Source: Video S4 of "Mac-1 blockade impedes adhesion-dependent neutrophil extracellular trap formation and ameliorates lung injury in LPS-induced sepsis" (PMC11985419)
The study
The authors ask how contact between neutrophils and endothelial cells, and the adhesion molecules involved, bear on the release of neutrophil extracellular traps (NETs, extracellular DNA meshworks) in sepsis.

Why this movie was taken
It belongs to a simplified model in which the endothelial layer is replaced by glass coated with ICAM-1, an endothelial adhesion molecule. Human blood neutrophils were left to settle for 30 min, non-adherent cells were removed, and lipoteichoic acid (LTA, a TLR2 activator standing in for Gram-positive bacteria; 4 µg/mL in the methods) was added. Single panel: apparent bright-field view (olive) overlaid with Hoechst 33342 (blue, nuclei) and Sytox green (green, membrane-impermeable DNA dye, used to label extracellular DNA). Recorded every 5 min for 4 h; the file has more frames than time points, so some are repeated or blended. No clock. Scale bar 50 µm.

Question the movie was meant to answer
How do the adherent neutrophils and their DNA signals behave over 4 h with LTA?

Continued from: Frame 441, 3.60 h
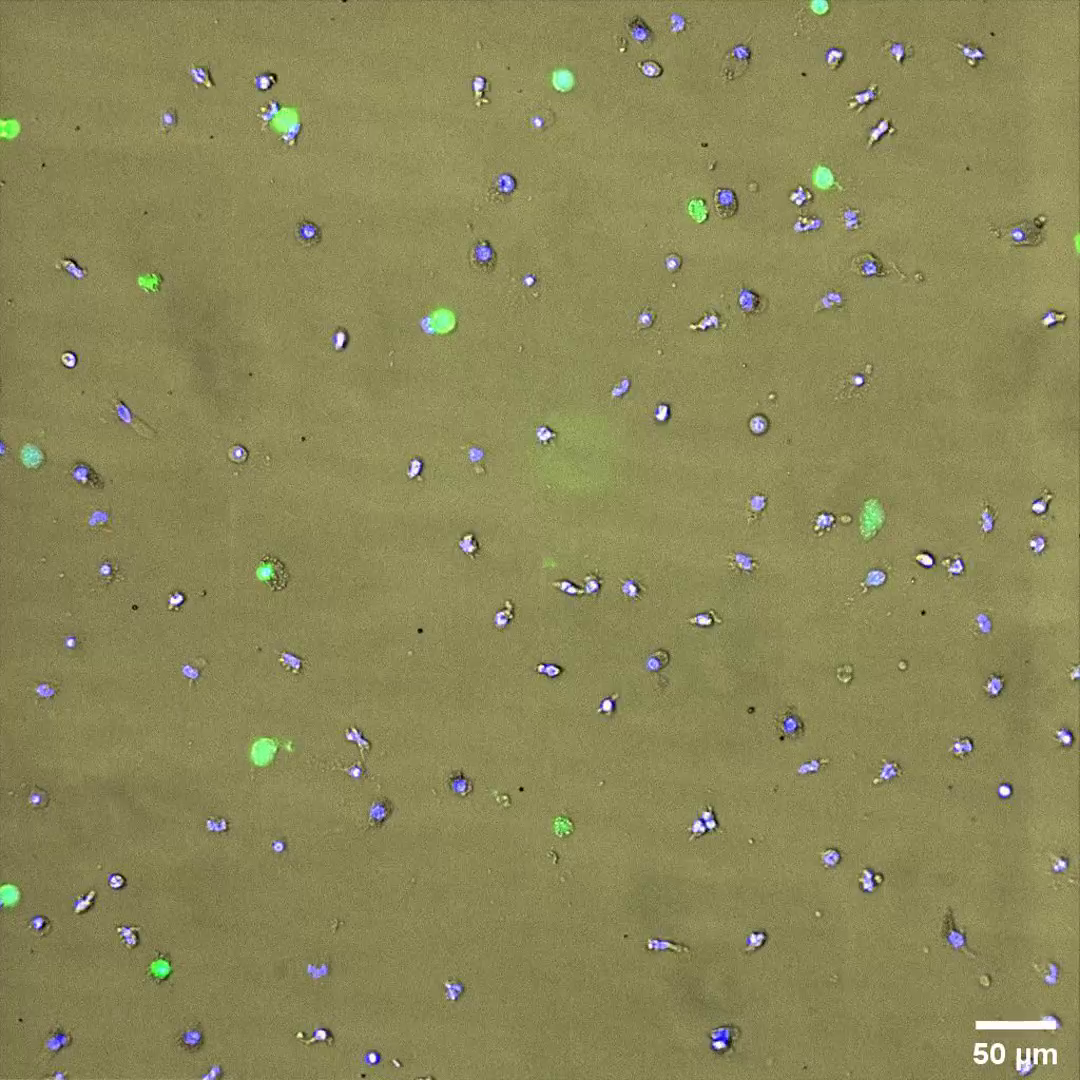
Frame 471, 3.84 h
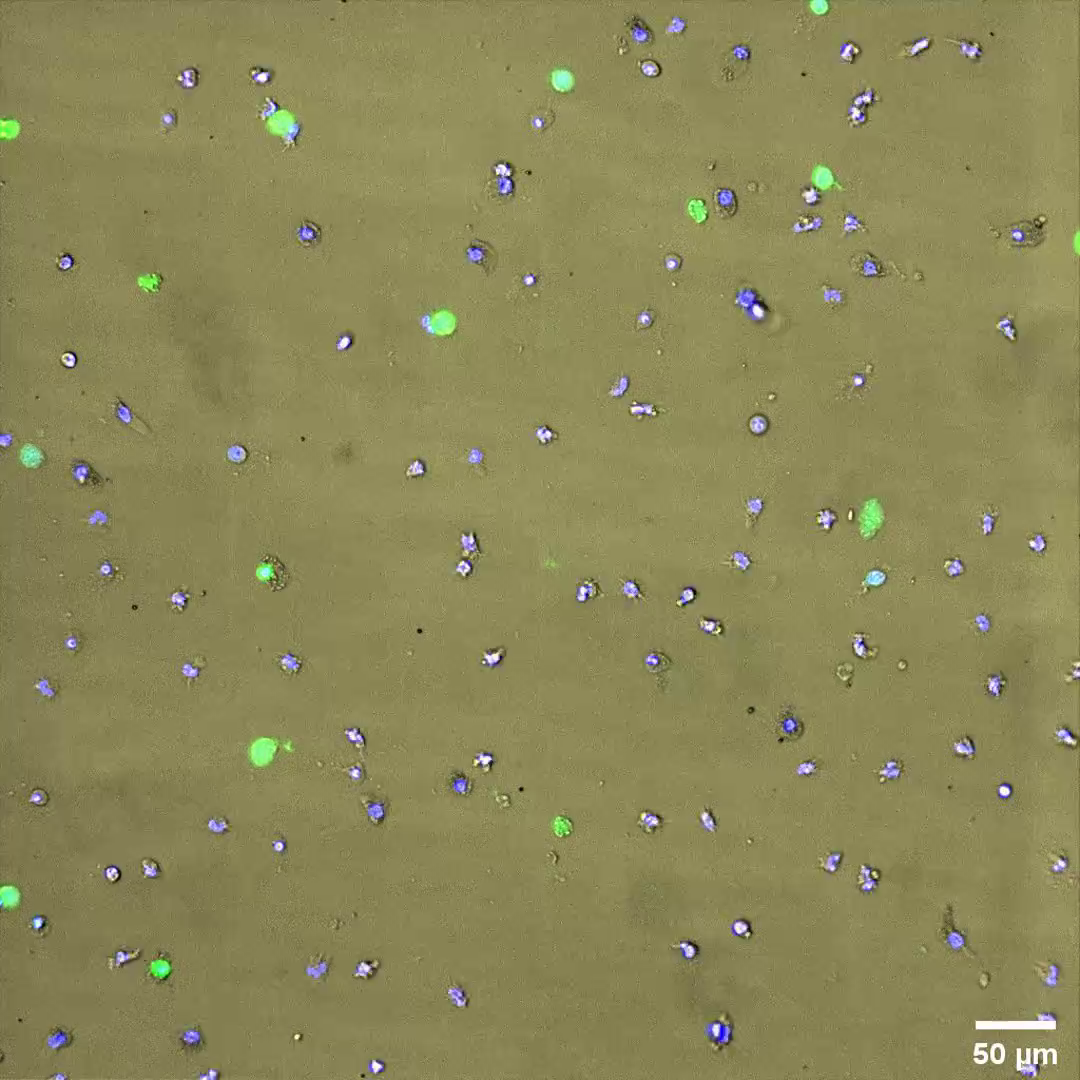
Another adherent neutrophil completes the sequence of broadened nucleus, then membrane failure. The smooth, tailed cell right of mid-field takes on clear Sytox by 3.68 h and brightens, so the trace at 3.60 h was real. A migrant touches it only later, by about 3.76 h, and so probably did not trigger entry. Its DNA stays inside the cell, fitting decondensation followed by lysis, or necrosis, but not shown NET release.

Near the lower left edge, a cell with a thin skirt now shows a Sytox tint over a still compact nucleus, closer to necrosis or late apoptosis if it persists. On the left, a round cell's Hoechst signal widens within one sampling step to fill much of its body, with at most a trace of Sytox at its rim one sample later: probably decondensation followed quickly by a failing membrane.

The mid-field haze disappears by 3.68 h, supporting floating material rather than an anchored NET. Some neutrophils keep crawling; lower clusters separate and new pairs form, including a refractile cell meeting a spread, Sytox-negative neighbour. Near 4 h, membrane failure remains sporadic.

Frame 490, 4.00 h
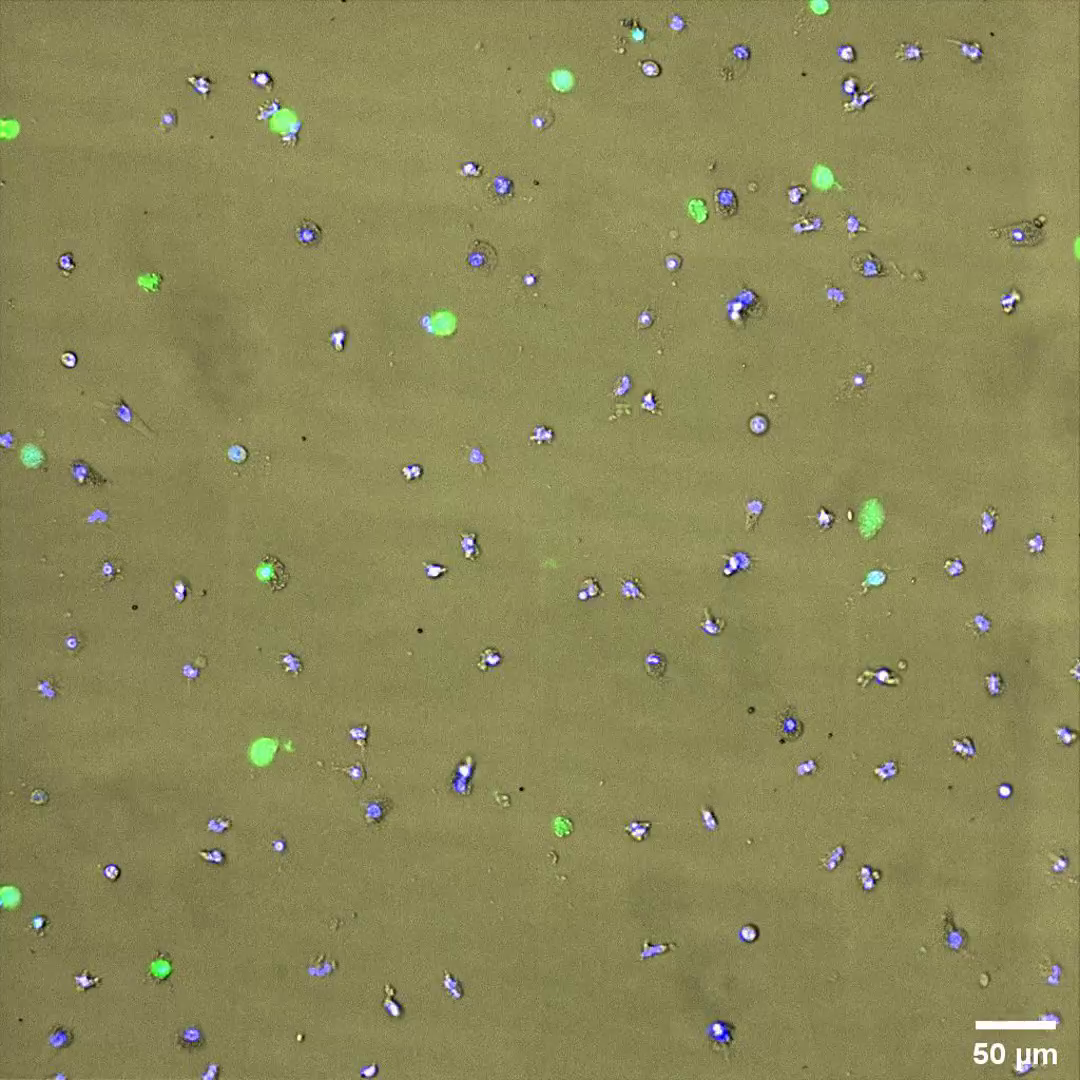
Membrane failure continues to the end, still one cell at a time, and by two apparent routes. The round left-hand neutrophil whose Hoechst signal had just broadened now takes on Sytox across its body, within about 10 min, which fits decondensation and then rupture. Near the upper edge, another neutrophil becomes Sytox-positive while its DNA looks small and compact and its body shrinks, closer to necrosis or late apoptosis. A round cell at lower left pales, with perhaps a trace of Sytox. The skirted cell near the lower left edge keeps its Sytox over a compact nucleus, supporting non-NET death.

Most neutrophils still exclude Sytox and some crawl: one probably covers about 38 µm to overlap a spread neighbour, while other pairs part. A migrant leaves granular fragments, probably torn-off membrane.

By 4 h about 15 of some 110 to 125 neutrophils are permeable, most after changes compatible with early lytic NET formation, but none visibly releases extended DNA. In the study's unstimulated recording only three Sytox signals exist at 4 h among over 220 nuclei, and just one adherent cell clearly follows this sequence. LTA therefore probably contributes beyond adhesion and ageing, though each condition is one field and cell densities differ.

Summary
Neutrophils grip ICAM-1 through β2 integrins, whose links to actin support spreading and crawling. Already attached at 0 h, they remained a mixed population: refractile migrants crossed tens of micrometres and met others briefly, while most cells were anchored. About 60% of nuclei stayed within 3 µm over 5 min early on and nearly 75% late, so motility fell slightly. Three Sytox- or Hoechst-stained swollen bodies that appeared by 0.16 h probably settled dead from the fluid.

From about 1.25 h, single adherent cells changed in place. In ten, the nucleus broadened, then Sytox entered: the first by 1.55 h, most around 2.5–3.0 h, others at about 3.6 and 3.9 h. Decondensation followed by membrane rupture probably explains this order. Five others, two of them within the first 20 min, let Sytox in over compact nuclei, closer to necrosis or late apoptosis. By 4 h about 15 of some 110–125 neutrophils had become permeable, and staining kept intensifying as more dye probably reached the DNA.

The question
The movie answers this partly. Over 4 h with LTA, most adherent neutrophils exclude Sytox, while a minority lose their membrane barrier cell by cell, mostly after nuclear broadening. Comparing 1.06, 2.13, 3.11 and 4.00 h shows this best: the lower-left and right mid-field cells go from compact nuclei to broad, pale, Sytox-negative ones, then to faint and finally strong Sytox. The study's PMA recording shows the same order in most cells, some ending in a diffuse DNA cloud, so these changes fit early lytic NET formation. No LTA cell spreads long strands or a cloud, so full release is not established and necrosis remains possible.

The paper's list names the stimulus as LTA. Its unstimulated recording has only three Sytox signals at 4 h among over 220 nuclei, and the LTA recording with Mac-1 blocked shows few, mainly one drifting clump. LTA and Mac-1 therefore both probably contribute, but these are single fields with different densities and perhaps donors, and no uncoated glass is shown.

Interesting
First, nuclear broadening was more clustered than rupture: five cells broadened between about 2.1 and 2.4 h, but their Sytox entry was spread from 2.5 to 3.0 h. The delay ran from 5–10 min to about 50 min. In PMA-treated neutrophils chromatin swelling drives rupture and larger cells rupture later (PMC6138659); here the two largest spread cells waited 40–50 min and two compact round ones 10 min or less, though one small tailed cell also waited about 40. Moderately sure, given 5 min sampling. Membrane-tension and chromatin reporters, with PAD4, elastase or gasdermin D inhibitors, would test this.

Second, the conversions occur in anchored cells. Nuclei of flat cells stayed put in over 80% of steps, those of refractile cells in about 43%. Firm adhesion may favour lysis, or doomed cells may simply stop; low confidence, since anchored cells are also the majority. Tracking every cell across ICAM-1 densities, with LFA-1 or Mac-1 blocked, would help.

Third, two permeabilised cells gain short Sytox-positive extensions by 4.00 h: a fragment beside the lower-left cell, unstained at 2.13 h, and, more faintly, the upper-right cell's tapered tail. DNA may be leaking along membrane remnants, a possible small exception to my "no release" reading; low confidence. DNase, and staining for citrullinated histone and elastase, would distinguish this from stained debris.

